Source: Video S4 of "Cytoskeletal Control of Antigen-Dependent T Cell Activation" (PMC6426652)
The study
The authors use traction force microscopy to measure forces at the contact between Jurkat T cells carrying the 1G4 T cell receptor and a soft surface coated with antigen, and test how the actin cytoskeleton relates to them.

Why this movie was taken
It is a drug test during a force measurement. A cell is activating on a 3 kPa polyacrylamide gel coated with the peptide-MHC antigen HLA-9V. Left, green: actin (actin-SNAP labelled with SNAP-Cell-505). Right, red: 40 nm fluorescent beads at the top surface of the gel, presumably the same field; bead displacement reports deformation of the gel. Jasplakinolide, a drug that stabilises actin filaments, is added during the recording after a stable contact has formed; a printed label marks treatment (500 nM in the text, 500 µM in the video caption). Confocal time-lapse, about 2 s per frame, printed clock 4.2 to 378.0 s. Scale bar 5 µm.

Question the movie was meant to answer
Do actin movement in the cell and bead movement in the gel differ before and after the drug, and if so how, where and how soon?

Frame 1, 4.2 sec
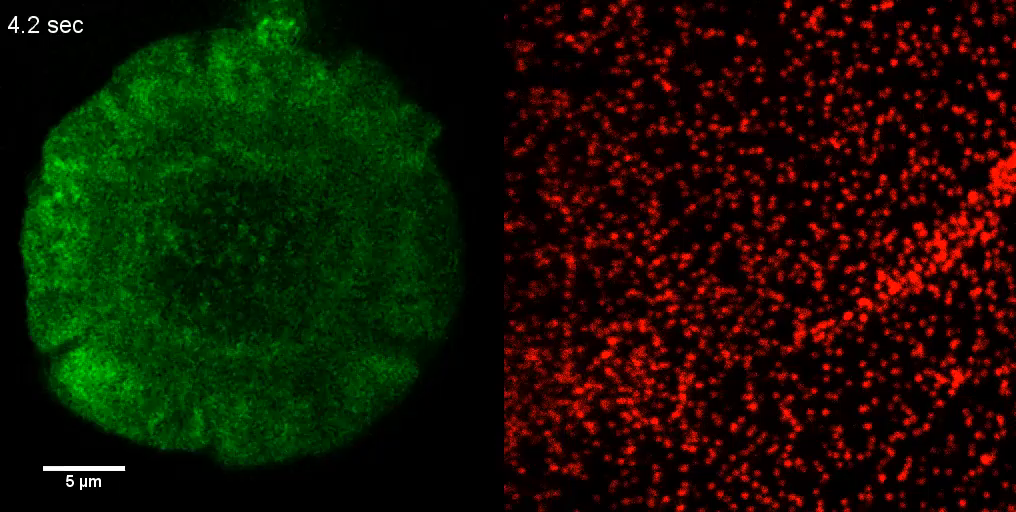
The Jurkat T cell has already spread into a flat disc about 26 µm across on the antigen-coated gel, the form a T cell takes when its receptors engage peptide-MHC and drive actin assembly at the contact. Labelled actin is richest in a scalloped peripheral band, broken by narrow clefts between lobes, and sparse in the centre, where only small puncta remain. This is the layout of a mature synapse-like contact: in other T cell work, Arp2/3 builds a branched network at the rim, membrane resistance and myosin II contraction drive it inward, and it is taken apart toward the actin-poor centre. That retrograde flow can drag on engaged receptors and so pull on the gel.

The beads report that pull only through their displacement over time, so this frame cannot give force; their uneven density, including the dense oblique streak, probably reflects how they settled in the gel. Flow, likewise, is still an inference.

Jasplakinolide will test the need for turnover. By stabilising filaments it limits disassembly and, in time, the monomer supply for new growth at the rim. If turnover sustains the traction, actin flow and bead motion should slow together; if existing filaments and myosin suffice, bead motion could outlast the flow.

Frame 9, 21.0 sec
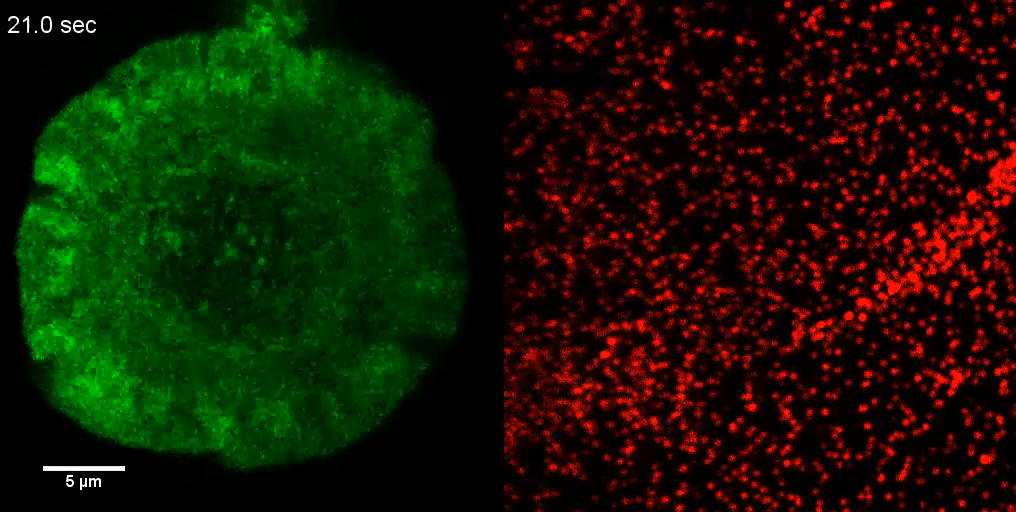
The T cell is feeding actin in from the edge of its contact and rebuilding that edge within seconds, with no drug label yet, so this is the untreated baseline. Bright patches and clefts in the rim move inward as slanting tracks at about 60 nm/s, slowing to about 10 nm/s halfway in and to almost nothing at the actin-poor centre. This is the retrograde flow reported in other Jurkat contacts, where it also falls from about 100 nm/s at the edge to near zero at the centre (PMC4956410). It is probably driven by branched assembly at the margin, which also creeps outward by roughly 0.3-0.5 µm, perhaps with myosin II pulling farther in.

Assembly is not even around the rim. On the left flank, the deep cleft beside the brightest lobe largely fills by about 10 s. Farther up, a new cleft cuts in from about 15 s and the actin band between them breaks into patches.

The central puncta stand out more but do not travel with the flow; whether they are anchored actin foci or endocytic structures this label cannot decide.

The beads show no coherent shift beyond about 10 nm. Flow this brisk therefore coincides with little new gel deformation, though steady strain would be invisible without a relaxed reference.

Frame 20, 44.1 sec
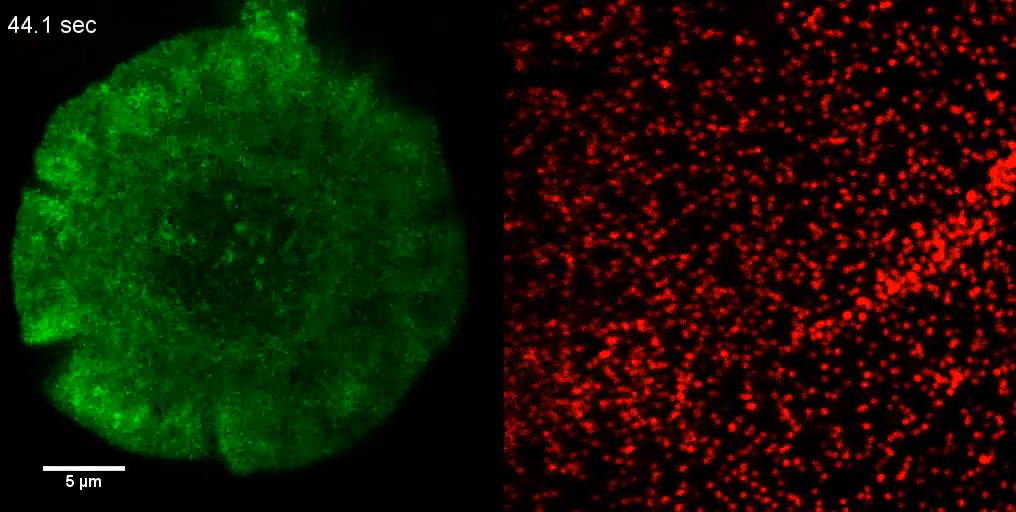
The T cell keeps drawing actin inward from its rim at about 65 nm/s while parts of the edge adhere and others withdraw, still untreated and with its spread nearly unchanged. On the lower left flank, a shallow notch opens into a deep cleft from about 36 s, while actin on its upper wall condenses into a bright wedge. The patchy rim just above evens out by about 34 s. Along the bottom, another cleft deepens late. An upper left cleft opens by about 29 s and has shrunk by 44 s, and one on the lower right closes. Lobes probably lose branched-actin support or adhesion locally, then regrow; a cleft could also be membrane lifting out of the confocal plane.

Several central puncta hold nearly the same places throughout, so they outlast the rim patches and are not swept along by the flow, which leans toward anchored actin foci rather than brief endocytic events.

The T cell also begins to tug on the gel. A few beads near the edge swing toward the cell centre by 0.1-0.2 µm and spring back, more often than beads outside the contact, while the average bead moves inward by only about 10 nm. Force is therefore probably applied in brief, local grips, as a slipping link between flowing actin and bound receptors would give.

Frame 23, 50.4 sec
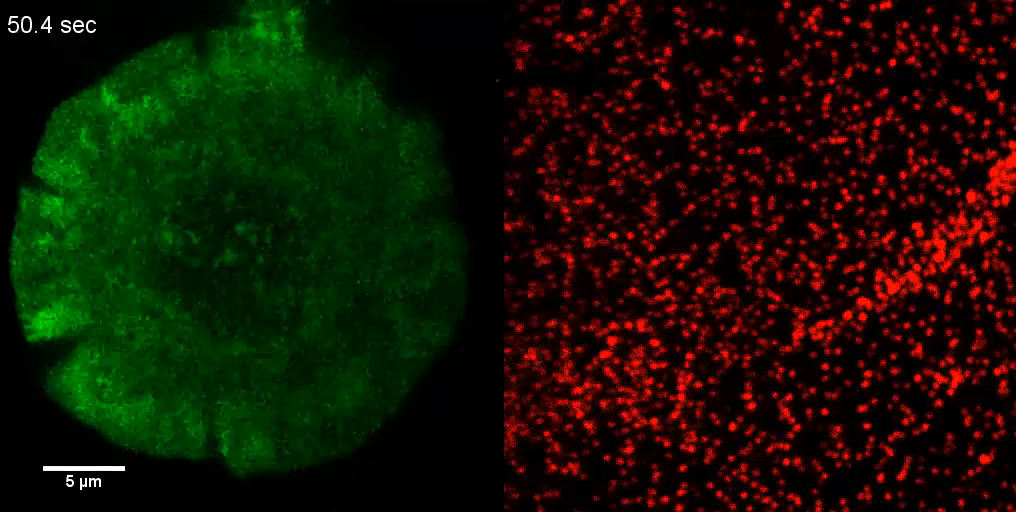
The T cell keeps its spread and its established clefts while redistributing actin within the rim, still before any drug label. The lower left cleft stays open, and the actin wedge on its upper wall remains bright while the lobe on the other side loses its brightest patches by about 48 s. Assembly and disassembly are therefore probably set lobe by lobe, not around the whole rim at once. The upper left cleft, which had been shrinking, is distinct again, and a narrow gap appears in the actin band near the top by 50 s, so these sites can probably weaken repeatedly.

Actin signal also dims over much of the contact, but a slight focus change or bleaching could do this, so it is not evidence of net filament loss.

Some central puncta hold their places while at least one fades by 50 s, so the foci are anchored but not all permanent. The beads show no clear displacement, leaving any new deformation below what is visible by eye.

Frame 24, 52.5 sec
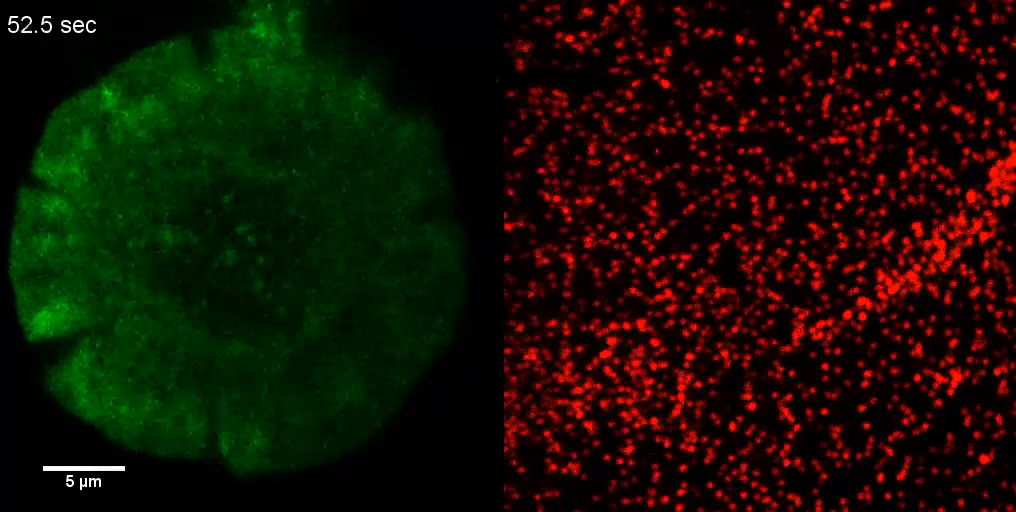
The T cell holds its spread and lobes over this single 2 s step, with no drug label yet, while the actin between rim and centre dims and the actin-poor centre looks larger and more sharply bounded. Such a broad drop with the outline unmoved is too fast and uniform to assign confidently to filament disassembly. A slight focal shift that excludes cortical or cytoplasmic actin above the contact is at least as likely.

The central foci stand out against the darker background, and the main ones keep their places. This suggests they lie close to the antigen-facing membrane, and fits anchoring rather than drift with a flow.

At the rim, the lower left cleft persists and the bright wedge on its upper wall remains, while the gap near the top now reads as a clear notch, continuing the local weakening seen there. The beads show no clear displacement, so these changes come with no visible new gel deformation.

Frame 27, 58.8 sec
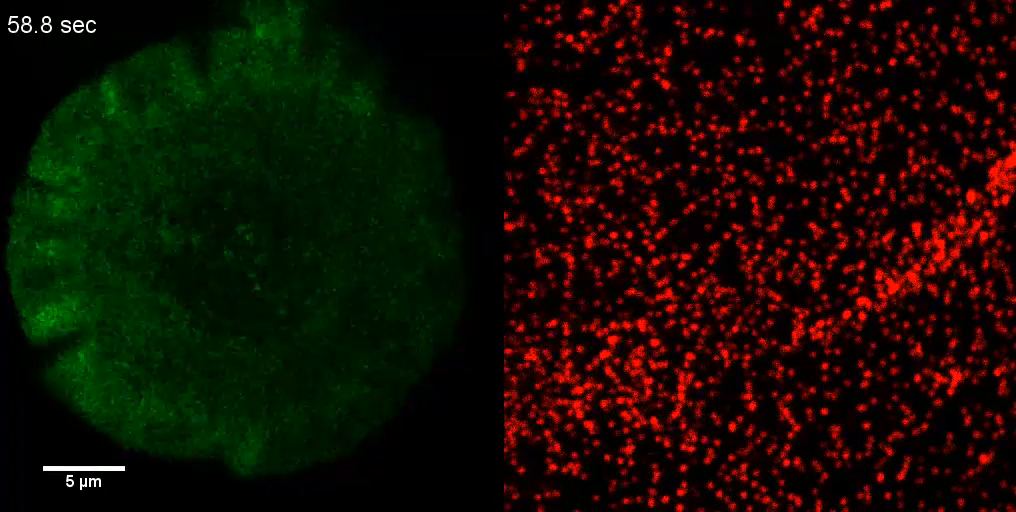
The T cell is breaking its left rim into finer actin units while keeping its spread, still with no drug label. Between the two left-flank clefts, the actin band resolves by about 57 s into regularly spaced short bars separated by darker gaps. On the upper left, a broad patch reaching inward dims and leaves a narrow radial streak at the edge. Branched assembly is probably confined to small sectors, with filaments bundling or the membrane folding between them; the label cannot separate these. The lower left cleft shortens at its inner end and the bottom cleft becomes hard to see, so some clefts reseal as the top notch persists.

The central foci nearly vanish at about 57 s, then several reappear in the same places by 59 s. That favours a brief focal change over disassembly and supports anchoring, although the inner band stays dim.

The beads show no clear displacement, so this local rim remodelling still brings no visible new gel deformation.

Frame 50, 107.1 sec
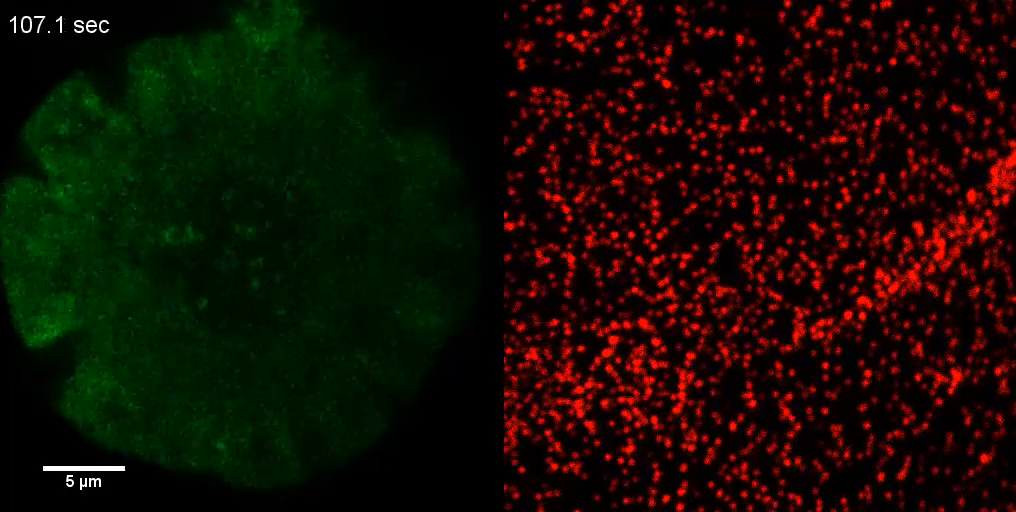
The T cell is still extending its contact, drawing rim actin inward and building traction, with no drug label yet. The right and lower margins advance by roughly 0.7-0.9 µm and the left edge by a few tenths, so adhesion and assembly still outpace retraction. Rim actin flows inward at about 45 nm/s, slower than in the first 45 s, so new assembly must have gone partly into this flow and partly into outward growth.

On the left flank, the short actin bars blend into a more continuous band by about 75 s, so they were transient. The lower left cleft nearly closes at that point, then reopens widely. A notch farther up deepens from about 84 s, and another cuts in above it late, isolating a lobe. Local loss of adhesion or actin support probably drives these retreats.

A short row of central actin foci becomes clear by 67 s and stays nearly in place to 107 s, strengthening the case for anchoring.

The gel now records the pull. Beads a few micrometres inside the edge drift toward the cell centre by about 20 nm on average, and individual beads make inward swings of 0.1-0.25 µm that build over seconds and release, more often than beads outside the contact. This looks like repeated loading and failure of links between flowing actin and bound receptors, though the links themselves are not labelled.

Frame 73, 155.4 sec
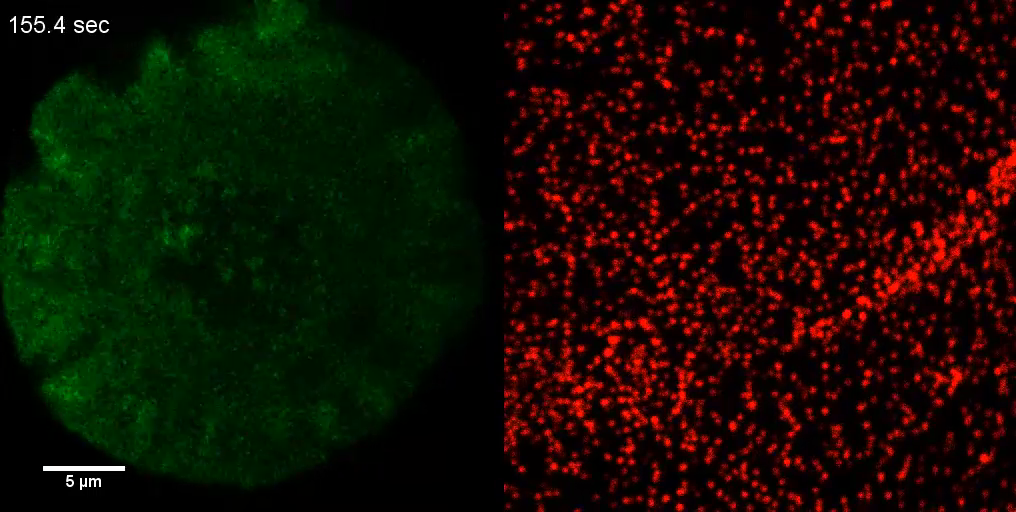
The T cell is filling in its lower left rim while it keeps flowing actin inward at about 43 nm/s and holding the gel under load. The lobe below the wide cleft grows toward its neighbour, narrowing the gap to a slit by about 139 s. Actin enrichment switches sides as it does so. The bright wedge on the upper wall fades, and from about 139 s the advancing lobe brightens, most at its tip by 147 s. This fits new branched assembly driving the lobe forward, probably with fresh antigen adhesion, though membrane settling into focus could contribute.

Repair is not uniform. Two upper left notches largely fill by about 130 s, then reopen by 147 s beside a small finger-like protrusion, while the upper right margin fills out and becomes rounder. The rim therefore still turns over and, with no drug label yet, remains the baseline.

The row of central foci left of the centre keeps its place and draws together into a denser cluster, while smaller foci change around it, so only some of them are lasting.

Beads inside the edge keep the inward shift gained earlier, with little further increase. Single beads still swing inward by 0.1-0.27 µm and spring back, many along the lower left and bottom of the contact. Traction thus looks like a steady pull made up of many short local grips.

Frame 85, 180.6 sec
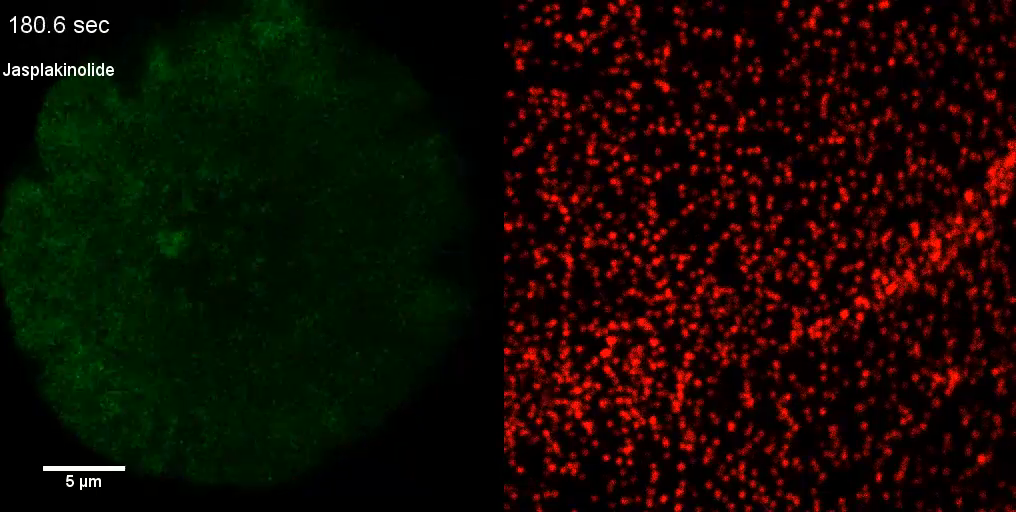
Jasplakinolide is now present, its label appearing at about 166 s, and for the first 15 s the T cell keeps its inward actin flow and its pull on the gel while its edge begins to falter. Rim actin still moves inward at roughly 40-50 nm/s to 181 s, as before the drug. Beads under the contact keep the inward shift built up earlier, with no relaxation yet. Drug entry and binding probably take longer than this.

The right margin is the first place to give way. A notch starts there at about 164 s, just before the label, and deepens to about 2 µm by 176 s, while the margin beside it falls back by a few tenths of a micrometre. In growth cones, jasplakinolide makes the leading edge retract because myosin pulls on while assembly fails (PMC3281045). That could apply here, but the early start means ordinary cleft opening may have begun it.

Just before the label, the lower left slit seals and actin concentrates at the base of the upper left lobe. That patch is still visible at 168 s but gone by 172 s, and the left band becomes smoother and dimmer. Stabilised filaments should not simply vanish, and the beads soften slightly too, so a focus shift could explain much of the dimming.

One central focus left of the centre tightens into a compact patch while its smaller neighbours fade, consistent with anchored filaments.

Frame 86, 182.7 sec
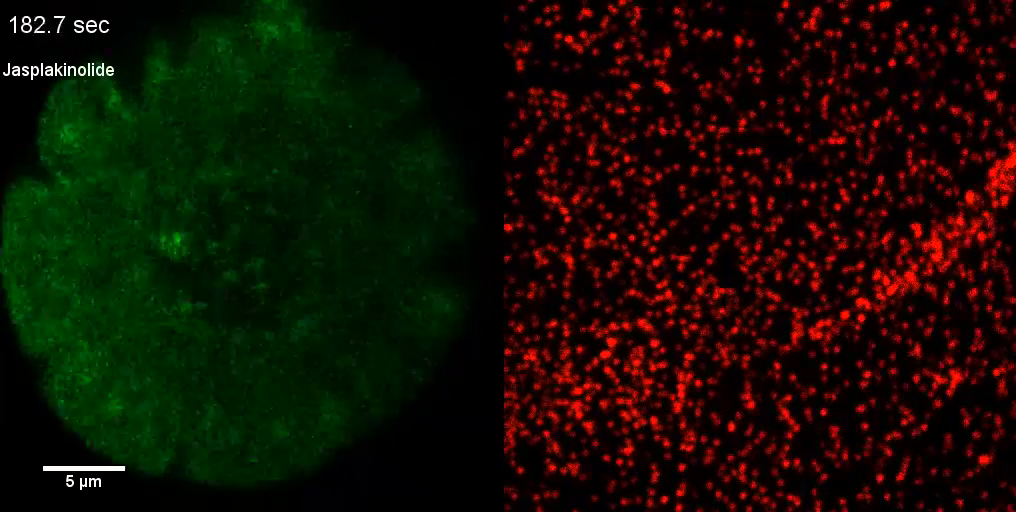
The T cell still has most of its contact actin about 17 s into jasplakinolide, and its rim is still sliding inward at roughly 40 nm/s. Within one 2 s step the signal rises by about half over nearly the whole contact, and several small foci reappear around the actin-poor centre while the larger one to their left holds its place. New assembly would hardly brighten rim, middle and centre together this fast. The beads become slightly less sharp at the same moment, so the focal plane has probably risen from the gel surface into the cell. The earlier dimming and loss of the smaller foci was therefore mostly focal, not filament loss.

What remains is a smoother left rim, without the strong bars and wedges of the baseline. That could be an early drug effect on local assembly, but one frame cannot establish it. The upper left lobe keeps its clefts and a modest actin patch, and the right margin stays notched, so that scalloping was not only fading.

Beads under the contact keep their inward shift, so the gel has neither relaxed nor been pulled further.

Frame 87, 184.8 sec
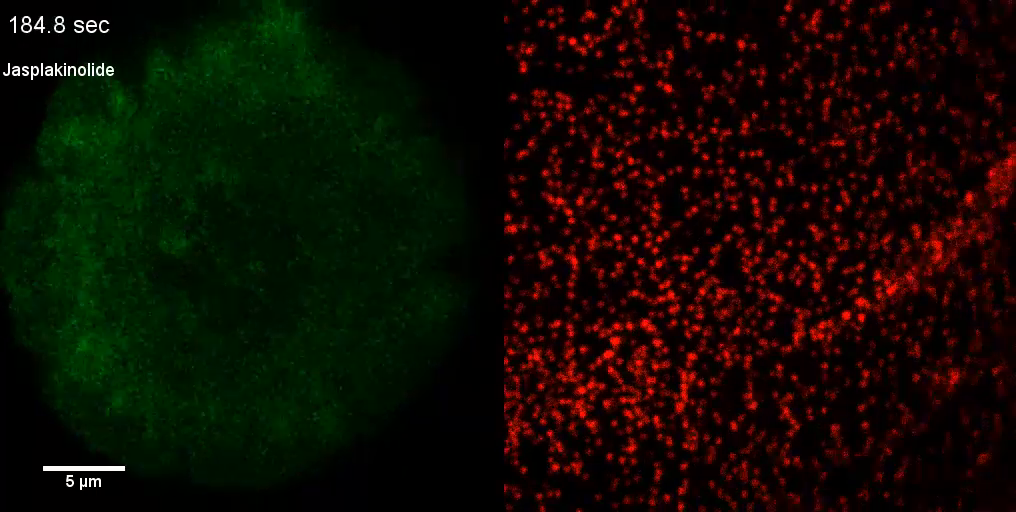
The T cell shows no clear new response to jasplakinolide over this 2 s step. It stays widely spread, with the upper left lobe and right-hand notches still recognisable. Its contact actin dims again, and the small central foci fade while the larger one to their left remains faintly in place. The beads lose sharpness at the same time, most toward the right and lower right, so the contact has probably slipped partly out of focus, unevenly, rather than lost filaments.

On the left flank, the outermost rim fades while actin a few micrometres inside it stays relatively bright. Inward flow would have to cover that distance in 2 s, far faster than retrograde flow measured in other T cells. The plane has more likely left the thin edge and is sampling thicker cortex just behind it.

Beads that remain sharp keep their positions, so there is no visible relaxation or gain of gel strain there; the blurred region cannot be judged.

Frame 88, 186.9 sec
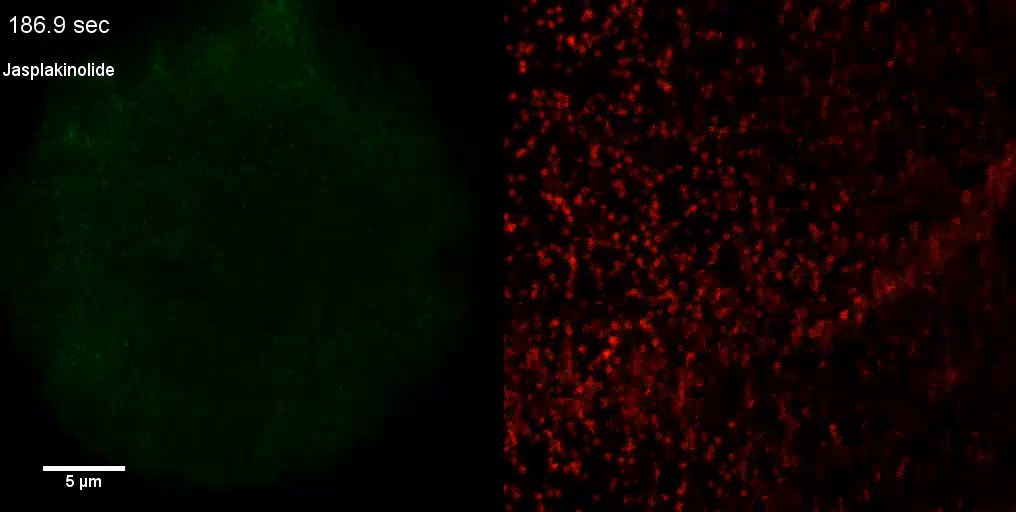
The T cell shows no jasplakinolide response that can be separated from loss of focus over this 2 s step. Its actin signal fades across rim, middle and centre together, leaving a dim disc about as wide as before, so the cell has not detached or collapsed. The beads, which carry no actin, fade as well, again most toward the right and lower right. Filament loss cannot explain that, and it would run against the drug's stabilising action.

The inner left actin band has faded too, while a small patch in the upper left lobe and the strand at the top margin remain visible. They may extend farther in height than the thin contact around them. The larger focus left of centre has disappeared, but it probably left the focal plane rather than disassembled; its return would test this.

The beads still resolvable show no clear convergence or spreading, so no change in traction can be claimed.

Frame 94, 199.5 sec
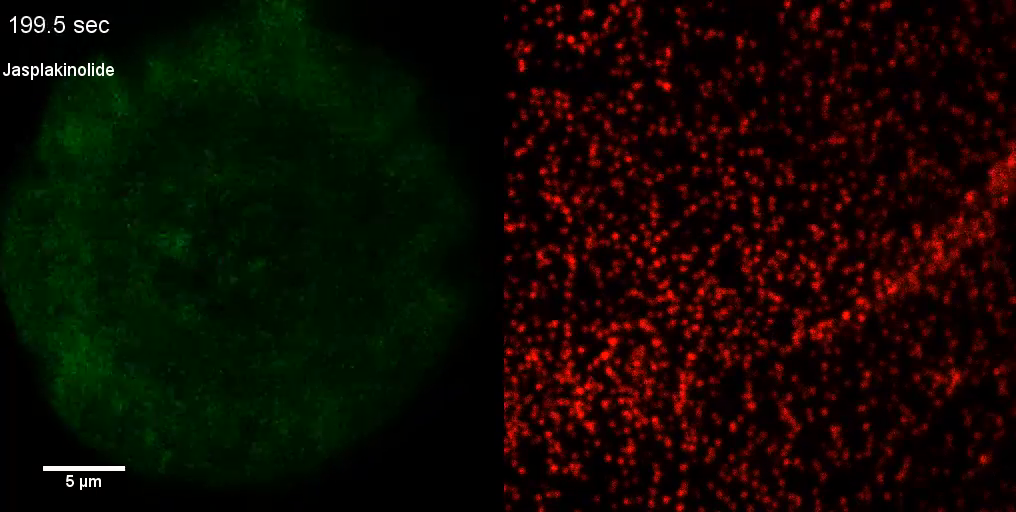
The T cell has kept its spread contact about 30 s into jasplakinolide, and its rim actin has largely stopped flowing inward. Through the blurred frames, the rim pattern can still be matched from 183 s to 199.5 s, and it has moved inward by only 0.1-0.2 µm, where the flow seen just before would have carried it about 0.7 µm. Most of that small step comes in the first few seconds, so the flow probably stopped within about 20-25 s of the label. A stabilised network that no longer frees monomers for assembly at the edge would stall in this way.

The larger focus left of the centre reappears in place at about 191 s, is lost again by 195 s, and is back by 199 s with a smaller neighbour. It had left the focal plane, not disassembled. Rim actin and beads fade and recover in the same rhythm, so those swings are focal too.

When sharp, the left rim is a broad, diffuse band with brighter areas in the upper and lower left, still without the crisp bars and wedges of the baseline, which fits slowed local assembly, though residual defocus could blur fine structure.

Beads under the left side return to within about 10 nm of their earlier positions. The gel has therefore not clearly let go, even though the flow that pulled on it has stalled.

